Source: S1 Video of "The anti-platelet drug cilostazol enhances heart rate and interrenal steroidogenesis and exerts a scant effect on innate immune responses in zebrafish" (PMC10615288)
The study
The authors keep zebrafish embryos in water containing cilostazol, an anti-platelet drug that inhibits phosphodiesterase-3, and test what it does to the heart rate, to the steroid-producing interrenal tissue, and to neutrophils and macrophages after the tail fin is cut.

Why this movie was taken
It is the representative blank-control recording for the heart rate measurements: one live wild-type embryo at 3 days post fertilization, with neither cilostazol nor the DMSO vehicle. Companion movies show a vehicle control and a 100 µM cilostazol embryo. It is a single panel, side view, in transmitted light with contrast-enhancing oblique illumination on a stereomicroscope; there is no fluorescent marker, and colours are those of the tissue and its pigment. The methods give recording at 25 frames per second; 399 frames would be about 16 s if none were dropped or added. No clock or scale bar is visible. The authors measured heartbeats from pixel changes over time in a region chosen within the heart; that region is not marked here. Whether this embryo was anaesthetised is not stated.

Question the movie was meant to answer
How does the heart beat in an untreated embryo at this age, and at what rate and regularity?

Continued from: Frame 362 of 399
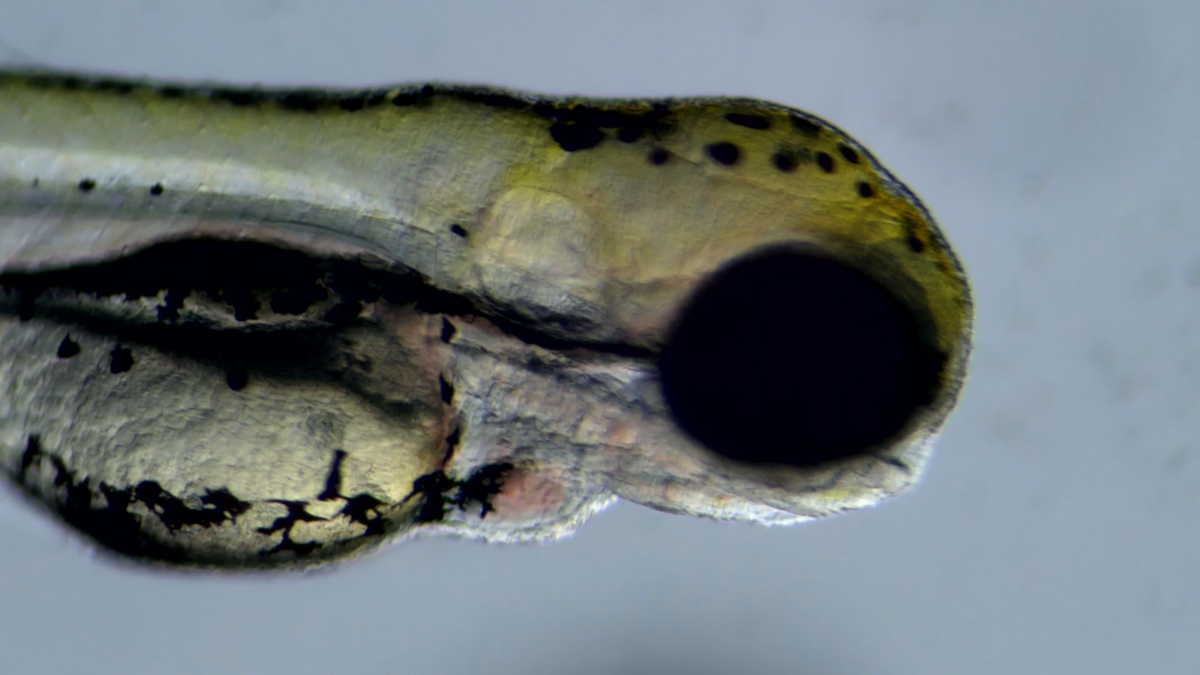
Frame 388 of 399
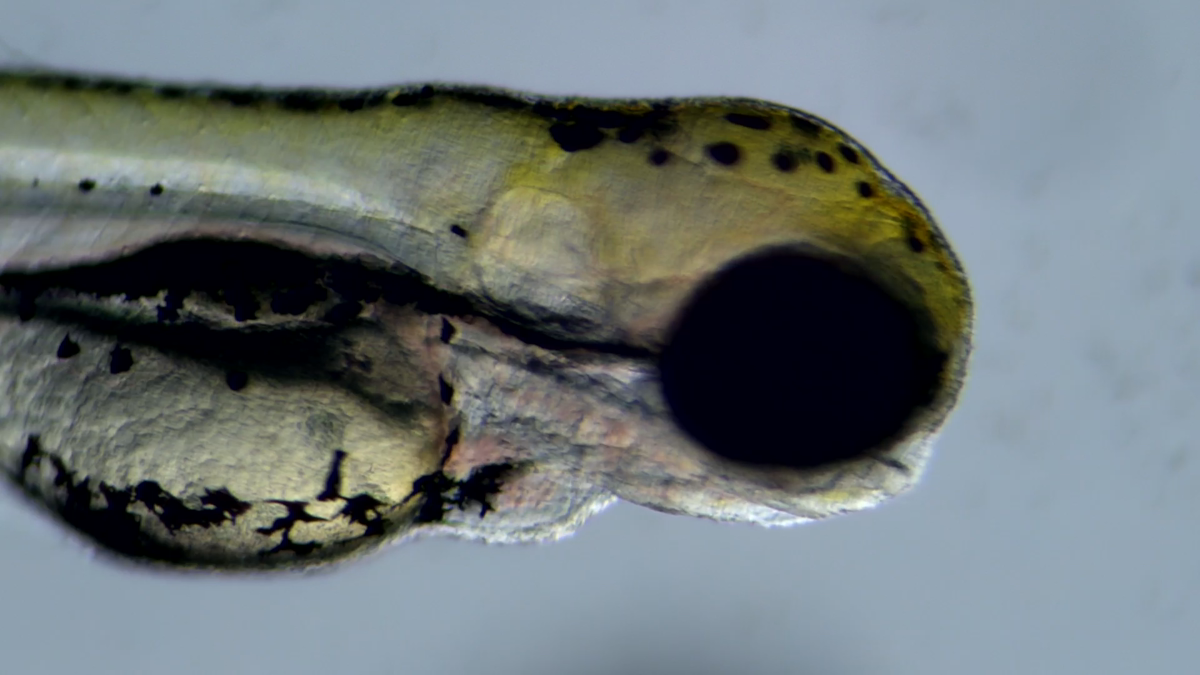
The heart keeps its pace through about three and a half more beats, with the same exchange of blood at each stage sampled. The ventricle is full beside a pale atrium at frame 362, then pale within a clear wall beside a loaded atrium at 366. Both stages return 22 frames later, at 384 and 388, as three beats of about 7.3 frames require. Between them, the ventricle is full at 371, less filled beside a densely loaded atrium at 375, and paling as the atrium fills at 379, each as that pace predicts.

Counted from 246, nineteen beats span about 138 frames, or about 207 per minute (205–208 allowing one frame of error), if frames are evenly timed at 25 per second.

The paled ventricle keeps a faint tint, probably because some blood stays behind after ejection, although overlying tissue could add to it. The body has crept back almost to where it lay before the jerk, too slowly to mimic a heartbeat, so the steady phase reflects the pacemaker rather than movement.

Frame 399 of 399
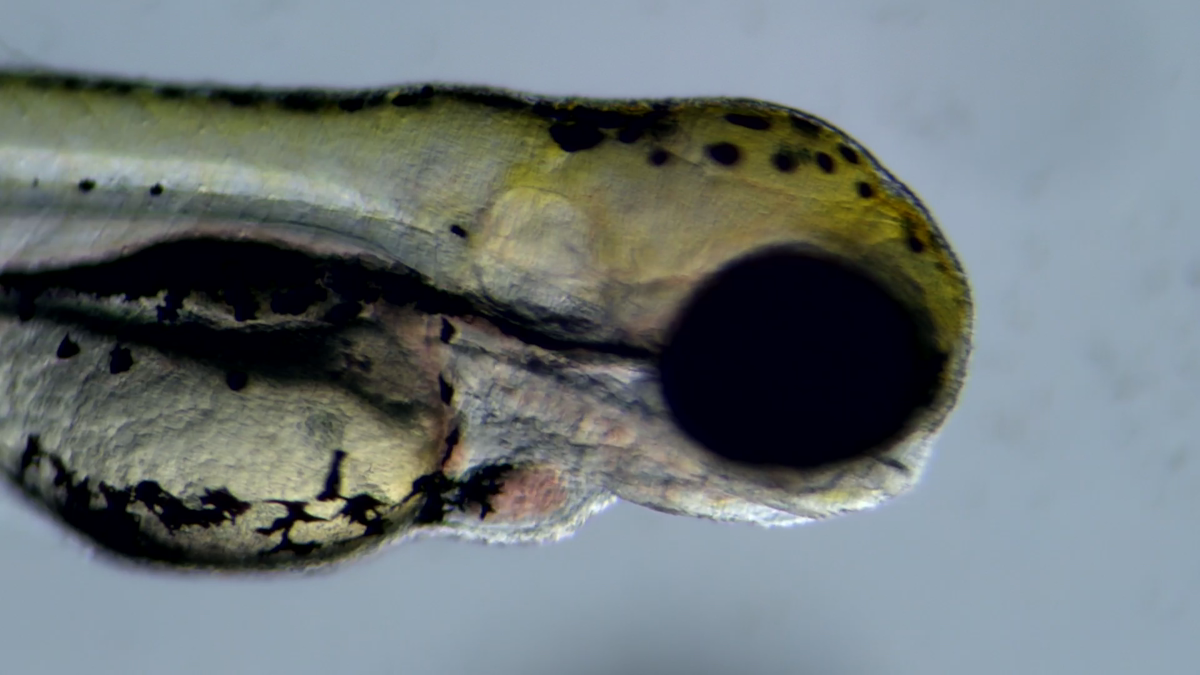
The heart ends the recording with one more complete beat. The atrium is loaded beside a pale ventricle at frame 388. Blood gathers at the rear of the ventricle by 390, and by 392 the atrium is pale and the ventricle densely filled. One step later the ventricle begins to pale while fresh blood enters the atrium. The ventricle is small at 395, the next transfer begins around 397, and by 399 the ventricle is full again, seven frames after 392.

Counted from 246, twenty-one beats span about 153 frames, or roughly 206 per minute (204–208 allowing one frame of error). Counted from the start, the atrium has emptied into the ventricle 55 times, about 207 per minute, if frames are evenly timed at 25 per second. No beat is dropped, so the pacemaker and atrioventricular conduction stay steady throughout, and beat-to-beat variation is probably no more than about 10 ms. This drug-free pace is one embryo's reference for judging whether PDE3 inhibition speeds the heart.

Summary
The 3-day embryo's heart works as a two-chambered pump. The atrium takes in venous blood at the front of the yolk, then contracts and loads the ventricle from behind, and the ventricle ejects while the atrium refills. One transfer runs from 244 to 246 (about 9.8 s): the full atrium empties within about 80 ms. The ventricle starts to pale by 248 and is nearly empty by 250, so ejection is slower than loading. It begins roughly 80–120 ms after atrial contraction, which fits slow conduction through the atrioventricular canal (PMC8371477). The same order repeats in every beat from start to end (16 s).

At 243 (9.7 s) the whole body jerked headward by about 2–3% of the eye's width, while specks in the background stayed put. It began to slip back within about 0.2 s, then crept almost to its starting place by 399. The heart's rhythm did not visibly change. All times assume even spacing at 25 frames per second.

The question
The untreated heart beats about 207 times per minute (3.5 per second): 55 atrial transfers in 16 s, each about 7.2 frames (289 ms) after the last. This is brisk beside one group's 171 ± 6 at 72 hours and about 27 °C (PMC13262856).

The rhythm is regular. Every atrial transfer is followed by ventricular ejection and no beat is dropped. Intervals estimated from both chambers range from about 274 to 302 ms, part of which comes from frame sampling, so true beat-to-beat variation is probably no more than about 10 ms. The rate slips by less than half a percent between the two halves, too little to interpret. One embryo cannot give the population baseline or show cilostazol's effect: on the same assumed frame rate, the vehicle-control companion beats about 247 times per minute and the cilostazol one about 343, so even the two undrugged embryos differ by 40.

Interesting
1. The body returns slowly after its jerk (243 to 399). The embryo moved relative to its background, so the dish itself was probably not shifted; a muscle twitch against an elastic or viscous mount is plausible, as is a water current. Filming the whole tail, with and without anaesthetic, would separate these.

2. The atrium refills while the ventricle ejects (248–251, and in every beat) inside a snug pericardium whose outline hardly moves. The overlap is clear. That ejection frees space and helps draw blood in is a guess, since atrial relaxation alone could explain it. High-speed imaging of both volumes and venous flow, before and after opening the pericardium, would test it.

3. The ventricle looks mottled when full (290, 399), with some mottling left when pale (301). The pale pattern repeats from beat to beat, so it belongs to the wall or the skin over it; the full chamber's grain repeats less well, as packed red cells would. Trabeculae start to assemble at about this age (PMC8916774), but confidence that they are seen here is low. Light-sheet imaging with myocardial and red-cell reporters, or embryos lacking red cells, would distinguish them.

